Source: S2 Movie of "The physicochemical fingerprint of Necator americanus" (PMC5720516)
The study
The authors examine the physical and chemical surface properties of infective third-stage (L3) larvae of the human hookworm Necator americanus. These larvae are enclosed in a sheath, the retained cuticle of the previous (L2) stage, which they can shed (exsheathment). Surfaces are studied by microscopy, atomic force microscopy and mass spectrometry.

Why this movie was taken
It is one of a set varying temperature (20°C or 37°C) and glass coating (with or without poly-L-lysine, a positively charged polymer). Here ensheathed, bacteria-free L3 larvae are on clean uncoated glass at 20°C, chosen to simulate the resting stage before infection; 37°C mimics meeting a human host. Single greyscale field, inverted optical microscope, no fluorescent marker. A 4x, 10x or 20x air objective was used; which one is not stated. The camera is listed at 100 frames per second, but the movie's playback speed is not given. No clock or scale bar is visible in the frames supplied; the paper gives exsheathed L3 length as about 542 µm and shed sheath length as about 610 µm. Many consecutive frames are duplicates.

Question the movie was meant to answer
How do the larvae behave on uncoated glass at 20°C, and what happens to their sheaths?

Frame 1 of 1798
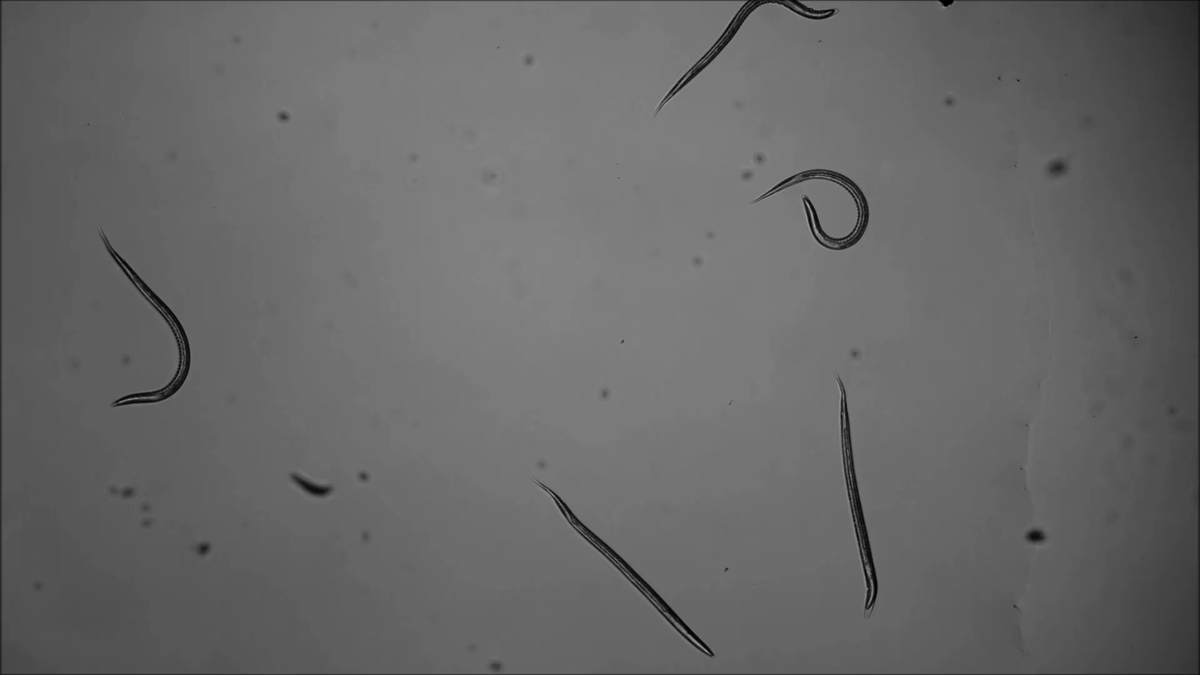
These are infective third-stage hookworm larvae, five in view, each a developmentally arrested, non-feeding animal still wrapped in the L2 cuticle as a sheath. In nematodes generally, longitudinal body-wall muscles, dorsal and ventral, shorten in alternation against a pressurised body cavity and an elastic cuticle, so the animal bends in waves that need something to push against. The loose sheath protects the larva from drying and abrasion, but it also sits between the larva and whatever it crawls on. Larvae at this stage live on stored lipid, so resting until a host signal arrives saves fuel. The experiment asks whether cool, uncoated glass, without host warmth or a charged adhesive surface, leaves them moving, gripping or shedding.

All five still look ensheathed: the dark body stops short of a pale, finely drawn-out tip, most likely the empty sheath tail, and no cast sheath lies nearby. The hooked larva's inner edge is finely scalloped, as expected if cuticle, probably the sheath, buckles where the bend compresses it. Two larvae are nearly straight and three are bent, so body-wall muscle tone probably differs between them. A single frame cannot tell active bending from a held resting posture.

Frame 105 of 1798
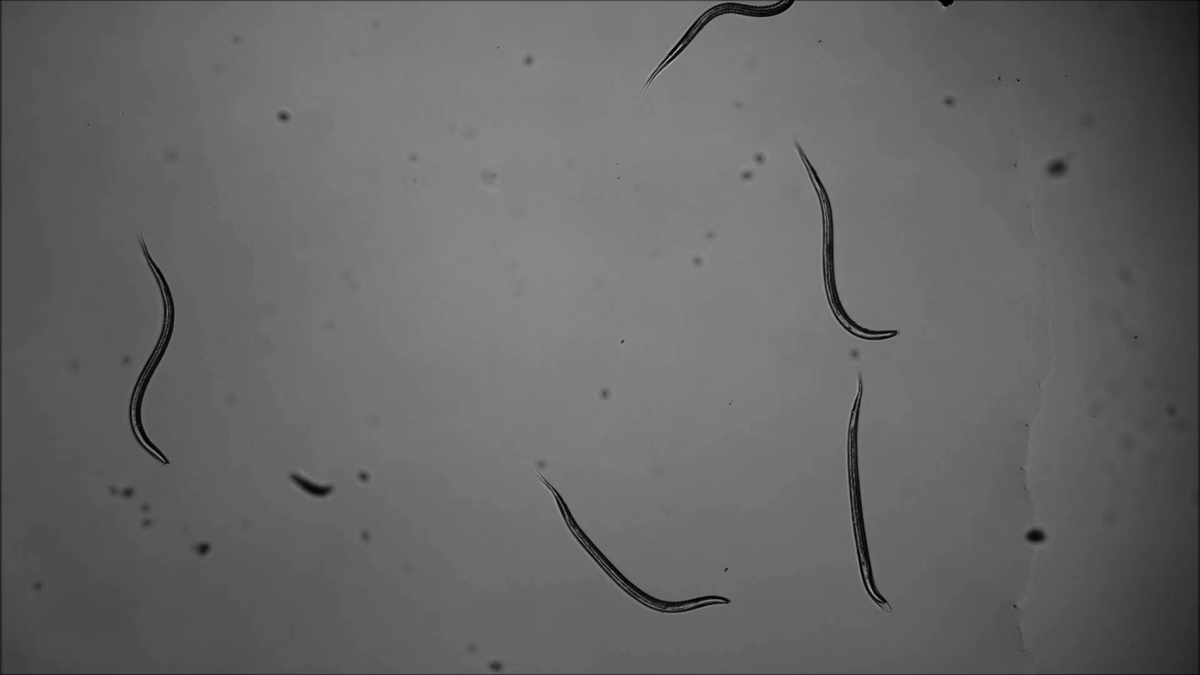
The larvae are not uniformly at rest: the left-hand and formerly hooked animals are thrashing, so their bends are active. Each passes from one body-wide bend to the opposite and back in roughly 75-85 frames. New curvature appears at the blunt, presumably head, end while the rear still holds the previous bend, then reaches the tail. This fits dorsal and ventral muscles contracting alternately in a head-to-tail wave. Despite this effort, both stay near their starting places, so most of the stroke probably slips against liquid and glass.

The lower, straight larva stays still at first, then bends its front half while its tail barely moves, suggesting activity beginning anteriorly. Its straight neighbour mainly shifts its head tip and tilts slightly. At that head tip a faint pale point extends beyond the dark body, probably slack sheath. The sheaths travel with their larvae and none is shed, so vigorous bending alone has not caused exsheathment here.

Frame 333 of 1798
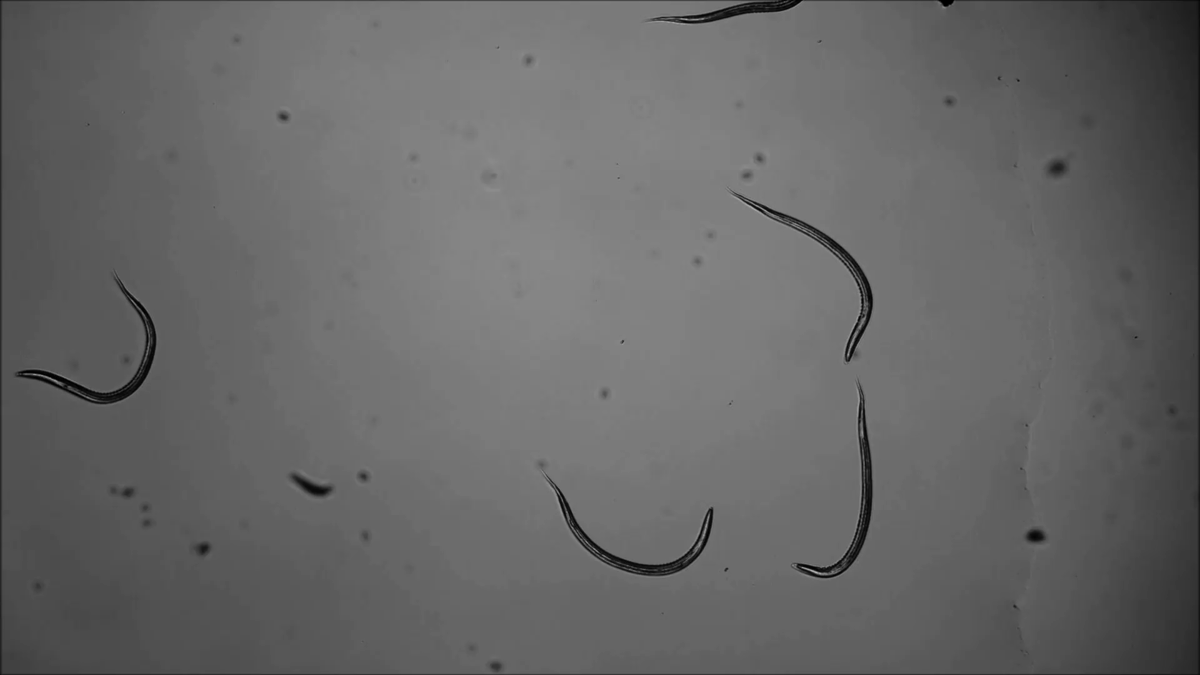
All five larvae are now active, so cool, uncoated glass has not kept them at rest. The nearly straight lower larva has gone from small head movements to sweeping its front half from side to side. The larva cut off at the edge also swings its body, carrying its tail across and briefly returning its other end to view. The upper larva still completes a full bending cycle about every 75-90 frames, while its two lower neighbours need about 100-145. The left larva is slowing, from about 75 to about 100 frames per cycle, so each animal seems to set its own rhythm.

The two lower neighbours sweep their heads widely while their tail tips move little. The sheath tail may cling weakly to the glass, but bending concentrated anteriorly could produce the same pivot. The upper larva's tail swings freely.

The straight larva's pale head cap follows every turn. It is not lengthening or opening and has begun to shorten, which supports slack sheath rather than progressing exsheathment. No larva has shed, and none has travelled far.

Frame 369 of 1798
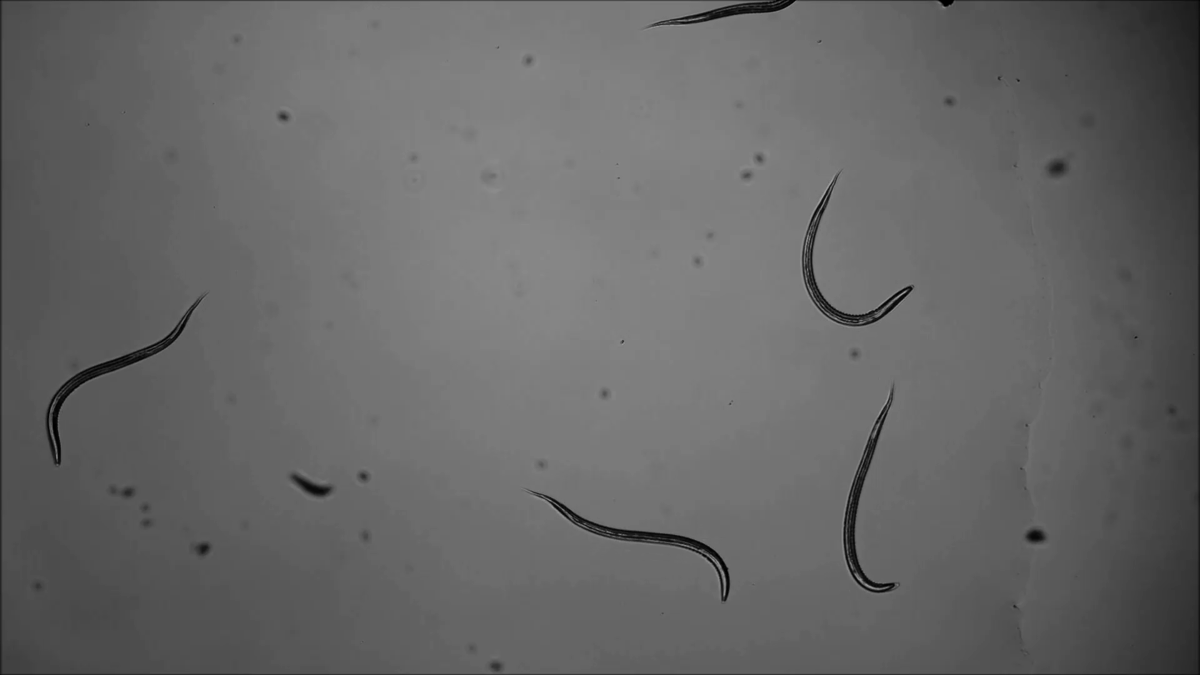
The larvae keep passing muscle-driven bends from head to tail, each at its own phase. The upper larva completes a reversal from one C-shape to the opposite in about 36 frames, consistent with its earlier cycle. Both its ends swing one way while its midbody moves the other. That recoil is expected of a body not anchored to the glass, because with negligible inertia the sideways drag forces must nearly balance.

The lower middle larva is caught halfway: its head has bent the new way while its rear keeps part of the old curve, giving an S. In its neighbour, the head hook flips and curvature now spreads into the midbody, so its bending is no longer mainly anterior. Its tail tip also shifts sideways, which weakens the idea of a firmly clinging sheath tail.

The edge larva barely moves, so activity is probably intermittent. The pale head cap still turns with its larva, and no sheath is shed.

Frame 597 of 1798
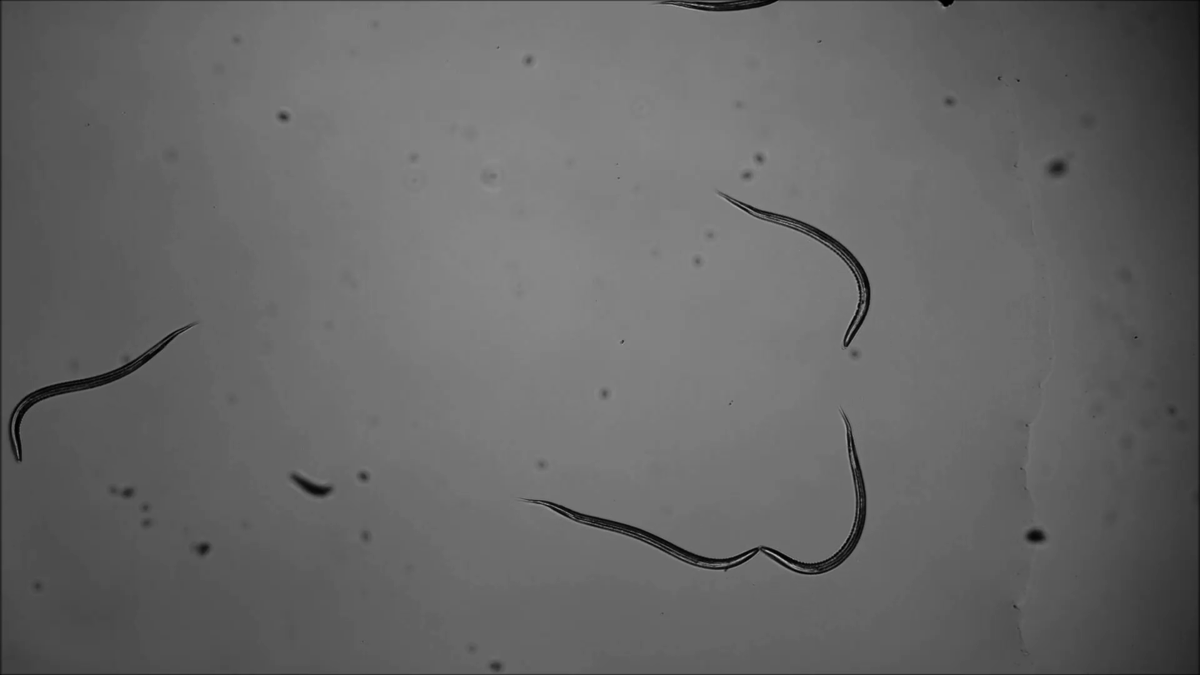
The larvae keep thrashing, each at its own rhythm, and none sheds its sheath. The lower right larva now throws its whole body from one C-bend to the other about every 42 frames. Its full cycle has shortened from about 140 frames to about 85, so it has sped up to the upper larva's pace as its bending spread beyond the head. Its lower middle neighbour holds each head direction for up to nearly twice as long, with its tail tip almost fixed. The left larva slows instead, to about 120 frames per cycle, while turning by roughly 30 degrees and creeping headward by about a tenth of a body length. The upper larva also prolongs one bend, so individual rhythms vary.

By the last frame, the sweeping heads of the two lower neighbours meet tip to tip. Since their bodies have hardly travelled, this looks like chance overlap of two strokes rather than attraction. Nematode heads carry touch and chemical sense organs, but no response can be judged yet.

The lower right larva's pale head cap shrinks to the thin rim seen on its neighbours. As it became active, its head has probably pushed forward into the slack sheath tip; the cap does not open. The edge larva mostly holds a bend.

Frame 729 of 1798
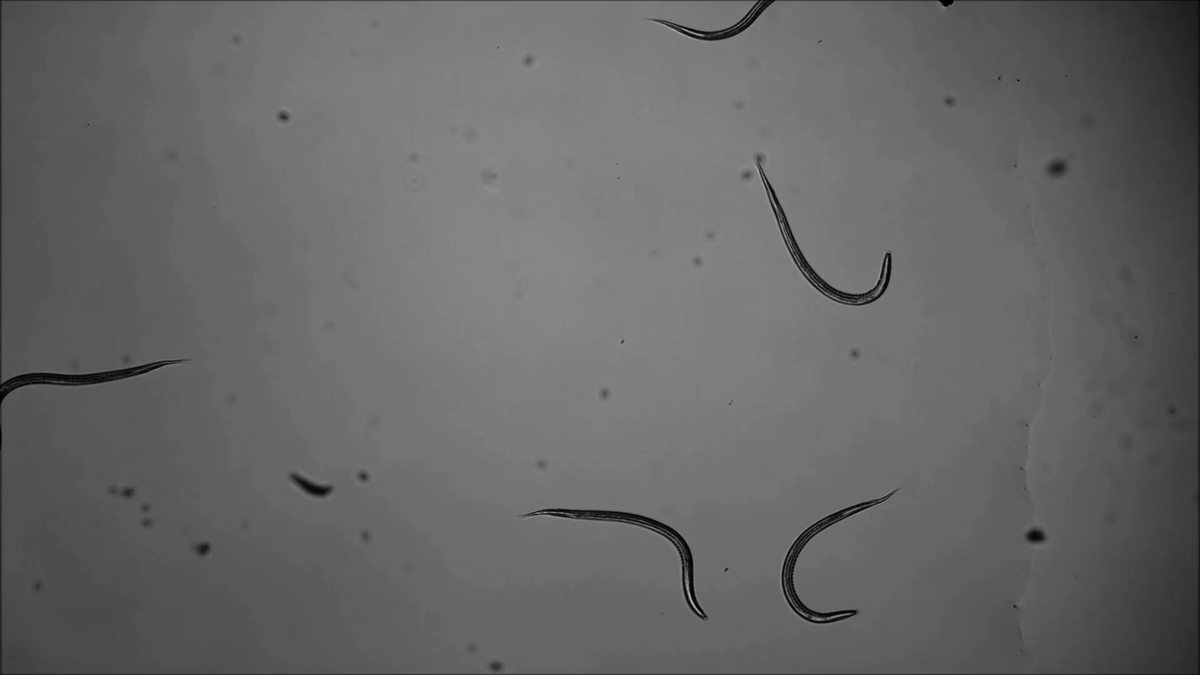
The touch between the two lower larvae brings no clear response: their heads are apart again within about ten frames. The lower right larva returns to almost the same C-bend about 90 frames later, so contact has not reset its rhythm. The heads then pass close without touching, and the lower right head swings away no faster than in its other strokes. The lower middle larva holds the head bend that met its neighbour for about 110 frames, its longest so far, but it was already slowing before the touch. Chance overlap remains the simplest reading, though a weak effect on that larva cannot be excluded.

The lower middle larva then swings its head hook across over about 60 frames. Its front bends the new way while the midbody keeps the old curve, and the bend moves backward but hardly sways the tail. It is the same head-to-tail wave, run slower and fading rearward.

The lower right larva also begins to travel: averaged over its strokes, its rear moves headward by nearly a fifth of a body length. The left larva edges headward by under a tenth, partly out of view. The upper larva repeats its postures at about the same pace. The edge larva deepens its bend and shows more of its tail. No visible sheath is shed.

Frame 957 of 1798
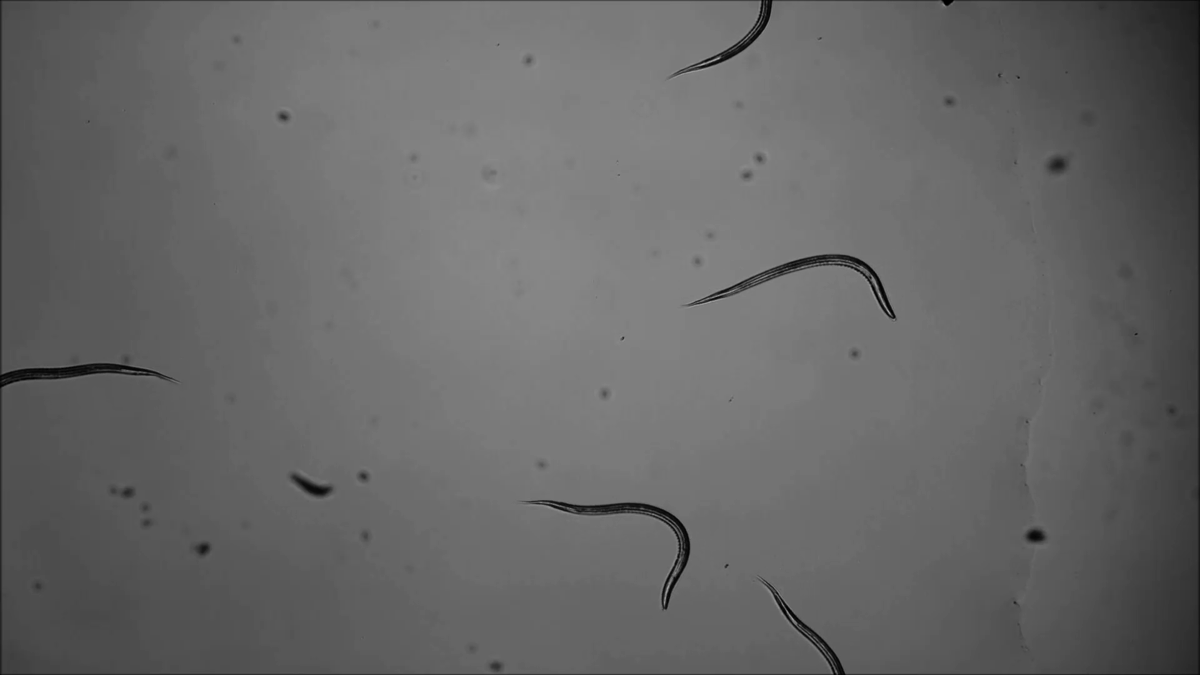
The lower right larva's travel now speeds up. Over roughly three cycles, its tail swings from side to side while moving headward by a little under half a body length, taking the head out of view. Its strokes thus no longer mostly slip. The neighbours do not move along with it, so bulk drift is unlikely. A head-to-tail wave should push the animal headfirst, and this larva probably gains thrust because its bends carry through to a freely swinging tail.

The lower middle larva gives a useful contrast: it curls almost into a loop, straightens through an S and reverses about every 114 frames, yet its tail moves little and it stays put. The upper larva cycles about every 85-95 frames without clear progress, so a free tail alone is not enough. Instead it turns: its midbody holds bends to one side about twice as long as bends to the other, and its body axis has rotated by about 35 degrees toward the longer bends. Lopsided bending of this kind would steer the animal.

The left larva appears to hold a shallow S for much of the interval. No cast sheath appears, though the traveller's head cap can no longer be checked.

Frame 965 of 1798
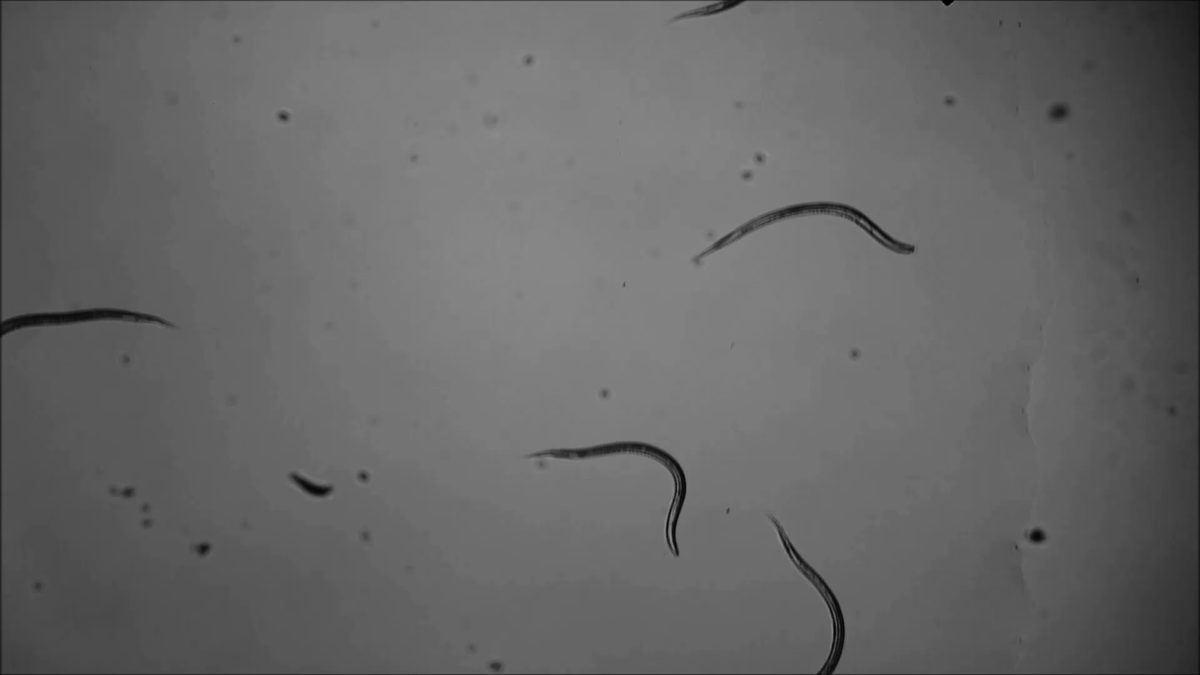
The upper larva is starting its next stroke at the head: within eight frames its front end swings outward and recurves, while the midbody keeps its earlier arch, turning a hook into a shallow S. The muscles on the opposite side are probably shortening at the head before this reaches the rear. The lower middle larva does the same more weakly, its head tip easing outward while the main bend persists and the tail barely shifts, consistent with its slower cycle.

The shared displacement of all five larvae is not locomotion: small particles and the faint line in the preparation move equally, while out-of-focus specks stay put, so the sample was moved, with a slight focus change. This brings more of the traveller into view without showing that it has backed up; its tail shifts only slightly relative to the sample. The left larva keeps its posture, and the edge larva is mostly carried out of view. No cast sheath appears, but the softer focus prevents judging fine sheath folds.

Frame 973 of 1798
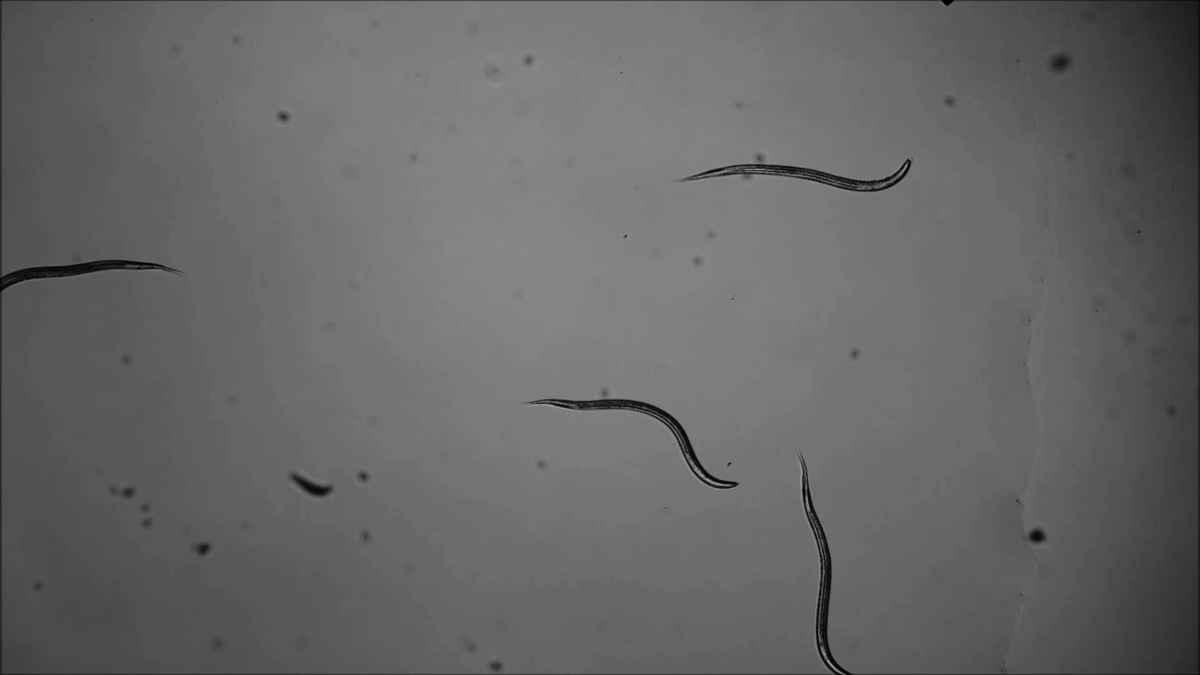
The upper larva carries its new stroke from head toward tail: the head recurves into a tight hook while the old midbody arch flattens and the tail straightens. Relative to small particles moving with the sample, both ends swing one way and the midbody the other, the recoil seen before. Its neighbour below turns a hook into an S as its head sweeps outward, yet its tail hardly moves, repeating its rear-fading wave.

The traveller's bend also shifts tailward, with the opposite curve following from the front. This fits forward-swimming muscle activity, but its tail mainly swings sideways, so no further headward gain shows. The left larva holds its posture, and the edge larva is out of view because the sample was moved again.

In sharper focus, fine scalloping on the upper larva appears along the newly concave side of its head hook, whereas it earlier lined the inside of the arch. This supports reversible cuticle buckling, probably of the sheath. The visible larvae show no shedding.

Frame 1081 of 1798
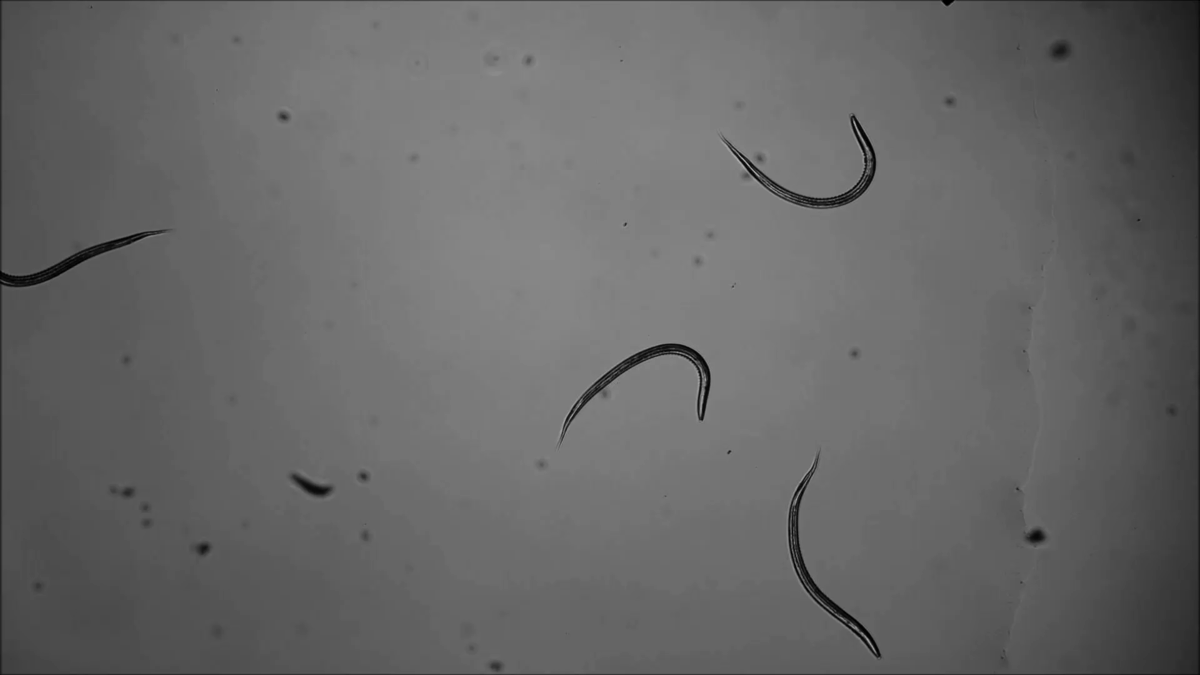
The lower middle larva now carries its bend all the way to the tail. Its head hook forms on one side, recurves into an S, then grows into the opposite arch about 54 frames later. Its tail stays nearly still until the new bend reaches the rear, then swings sideways and slightly headward. Its waves therefore do not always fade rearward, which further weakens the idea of a stuck sheath tail. Stronger rear muscle recruitment is one possible cause.

The upper larva completes a full cycle in about 90 frames, its usual pace, again with scalloping inside its bend. It stays in place but keeps turning the same way, its body axis rotating by a further 30 degrees or so. The traveller keeps alternating its curvature, roughly every 36 frames, but makes no clear net headward gain once a small sample shift is allowed for. Its run has therefore stopped while its thrashing continues, so vigorous bending does not guarantee progress.

The left larva ends its held posture: the visible arch gives way to opposite curvature and its tail swings. Pausing is thus reversible. The traveller's head is back in view with only a thin cap rim, and no cast sheath appears.

